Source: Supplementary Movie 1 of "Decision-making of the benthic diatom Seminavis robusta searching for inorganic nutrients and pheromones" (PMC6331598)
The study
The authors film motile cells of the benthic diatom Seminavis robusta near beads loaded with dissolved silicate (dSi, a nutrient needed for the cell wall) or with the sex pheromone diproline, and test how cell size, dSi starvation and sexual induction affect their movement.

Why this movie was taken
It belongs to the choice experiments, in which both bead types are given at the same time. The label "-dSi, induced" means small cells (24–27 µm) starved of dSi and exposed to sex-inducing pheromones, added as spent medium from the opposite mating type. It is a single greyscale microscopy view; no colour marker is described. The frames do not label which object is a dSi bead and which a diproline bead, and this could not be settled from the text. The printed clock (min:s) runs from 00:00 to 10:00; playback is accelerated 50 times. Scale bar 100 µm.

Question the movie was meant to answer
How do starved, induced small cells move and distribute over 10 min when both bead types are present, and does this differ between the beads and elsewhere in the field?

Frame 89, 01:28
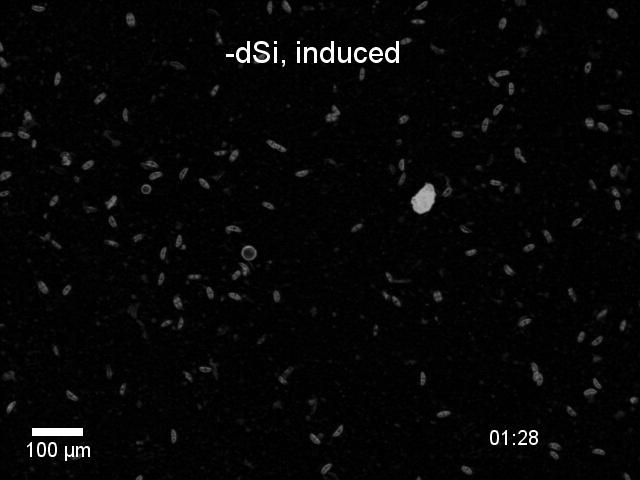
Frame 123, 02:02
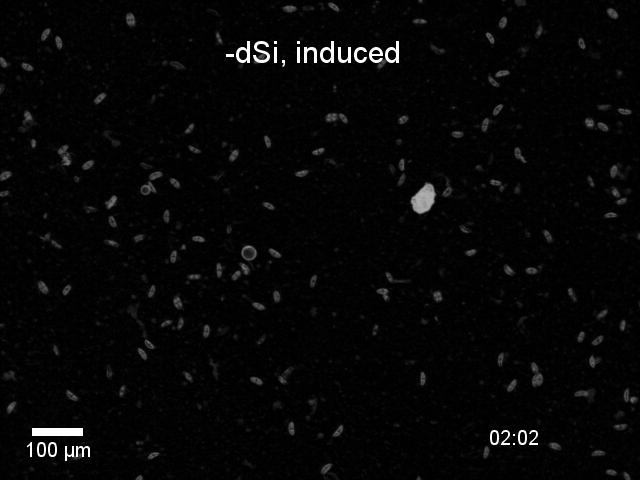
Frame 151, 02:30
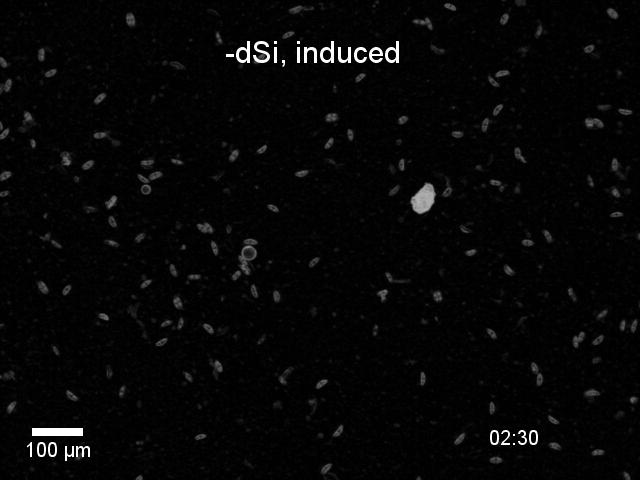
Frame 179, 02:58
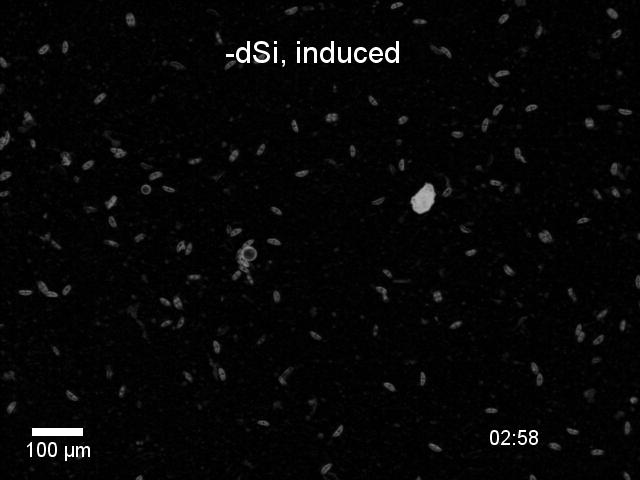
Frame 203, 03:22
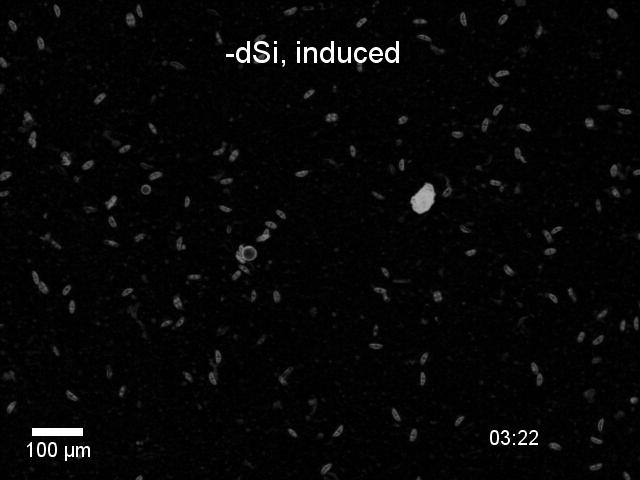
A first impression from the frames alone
A stationary body away from every bead is visited by gliding cells again and again. Seen: in many sampled frames (about 01:24–02:02, 03:42–04:34, 04:52–05:24, 05:42–06:00, 06:34–06:44, 07:54–09:24) one or two mobile cells touch this body or lie within a few tens of µm of it. Other immobile cells nearby seem to get fewer visits. No crowd builds, so counting bead crowds alone would miss this. Inference: it may be a weak natural source, such as a sibling pair, a stalled division product or a leaking cell releasing pheromone or silicate, or simply a sticky spot. One or two cells confined locally by frequent reversals could also explain it.

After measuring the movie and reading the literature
A still cell pair's visits: mostly one cell
A motionless diatom pair seems to draw repeat visitors, but one locally wandering cell supplies 234 of 334 visitor-seconds and the pair does not stand out among 30 motionless objects; a faint hint that cells linger longer at such pairs rests on five bodies in one movie.

Small, silicate-starved, sexually induced Seminavis cells glide about a field with two beads. The first reader noticed a motionless four-lobed body, far from both, that cells seemed to visit repeatedly, and suggested a weak source.

What is untested comes first: nobody stained the body, measured adhesion or measured any chemical, and the second movie shows no clear body of this shape.

The body and the contacts are real. It stays still for ten minutes and resembles four other two-cell bodies in the field. Cells press against it in several episodes.

Most of the visiting, however, is one cell. After correcting an identity swap at a contact, four cells come within 39 µm, and one of the four supplies 234 of 334 cell-seconds and three of six visits. It stayed within 106 µm all movie. Rotating its path about its own centre gives the body a median of 213 s, so once its home range is granted no extra pull is needed. Other cells are comparably confined.

Among 30 immobile objects the body ranks third for time and sixth for visits and visitors. Only 2.3% of random points have as much time, but with 30 candidates such a site is expected about half the time. Cells nearby show no inward heading. The larger sphere, measured identically, has 1892 s, fourteen visitors and inward heading.

Some results go the other way. Visits to this body are longer than to other immobile objects (p=0.03). Across the five doublets, 24 visits have a median of 29 s, against 18 s for 100 visits at 27 other objects. With each body as one unit the evidence is borderline (p 0.02-0.08 with five doublets, 0.05-0.11 with the three selected like the controls). The doublets were picked by eye, and density and size were unmatched. Cells may linger at wide obstacles; this is a hint only.

A pheromone source is unlikely: the cells are MT+, induced with sterile-filtered medium, and diproline comes from MT-. Induced starved cells did not gather at silicate beads.

The paper counts cells around beads and pools the rest. Reversing, random-walk gliding is documented for this species, and collision-induced reversal in another diatom.

Verdict: contacts confirmed, a special attracting body not supported; brief retention at doublets remains open.

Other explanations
1. Contact retention: a cell pauses against a wide obstacle or its mucilage, then leaves. About 25%. For: cells lie against the same edge for tens of seconds; longer visits at doublets. Against: of five doublets, two have only 98 and 114 s; body-level significance is borderline and depends on which doublets are admitted. Adhesion was not measured, and local cell density and body size were not matched in the class test.

2. A weak source of pheromone or silicate. About 8%. For: high time rank; the same longer visits; cell 154 came from beyond 100 px. Against: no inward heading at 15-60 px and few visitors, while the real sphere shows both. Cells are MT+ given sterile-filtered medium, and diproline comes from MT-, so no pheromone producer is expected; induced cells did not accumulate on silicate beads. No chemical was measured.

3. Artefact of tracking or display. About 2%. Contacts are visible by eye. One swap was found and fixed; tracks at other bodies were not all checked by eye.

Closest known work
Nearest: PMC11962607 (opened in passages). It describes gliding of five diatoms including S. robusta: straight tracks with occasional turns and reversals, reversals producing a one-dimensional random walk. Same: the motion that returns a cell to one place. Different: no immobile-cell targets in the passages read.

PMC10547550 (opened in passages): collisions that impede motion induce reversal, and cells move faster on existing mucilage trails, in a non-photosynthetic diatom. Same: a mechanical route to contact and return. Different species; no retention at pairs in the passages read.

PMC8217010 (opened in passages): Cylindrotheca mt+ cells search for and cluster around mt- cells. Different: needs the opposite mating type, and clusters form.

PMC4726125 (opened in passages): diproline detected in S. robusta MT- cultures after SIP+.

PMC6331598 (source): bead attraction only.

What would be left as new is only the unproven hint of longer visits at doublets. A targeted search returned no obvious match.

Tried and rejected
- First count of five visitors and 316 s: two cells swapped identity on touching; corrected to four and 334 s.
- My earlier statement that doublets as a class show nothing: withdrawn. Totals are 406, 334, 244, 114 and 98 s, but the class test leans towards longer visits. Not promoted: borderline by body, unmatched controls, two doublets exempt from exclusions, one of them in the sphere's neighbourhood.
- Heading bias: none.
- Speeding up near the body: resident cell 1.81 px/2 s near, 1.67 far; no clear change.
- Drift or repeated frames: none found.
- Density-matched random points, run before the swap fix: time 0.048, visits 0.13.
- Limits: subtracting the static image hides part of an overlapping cell; tracks in bead crowds are approximate.

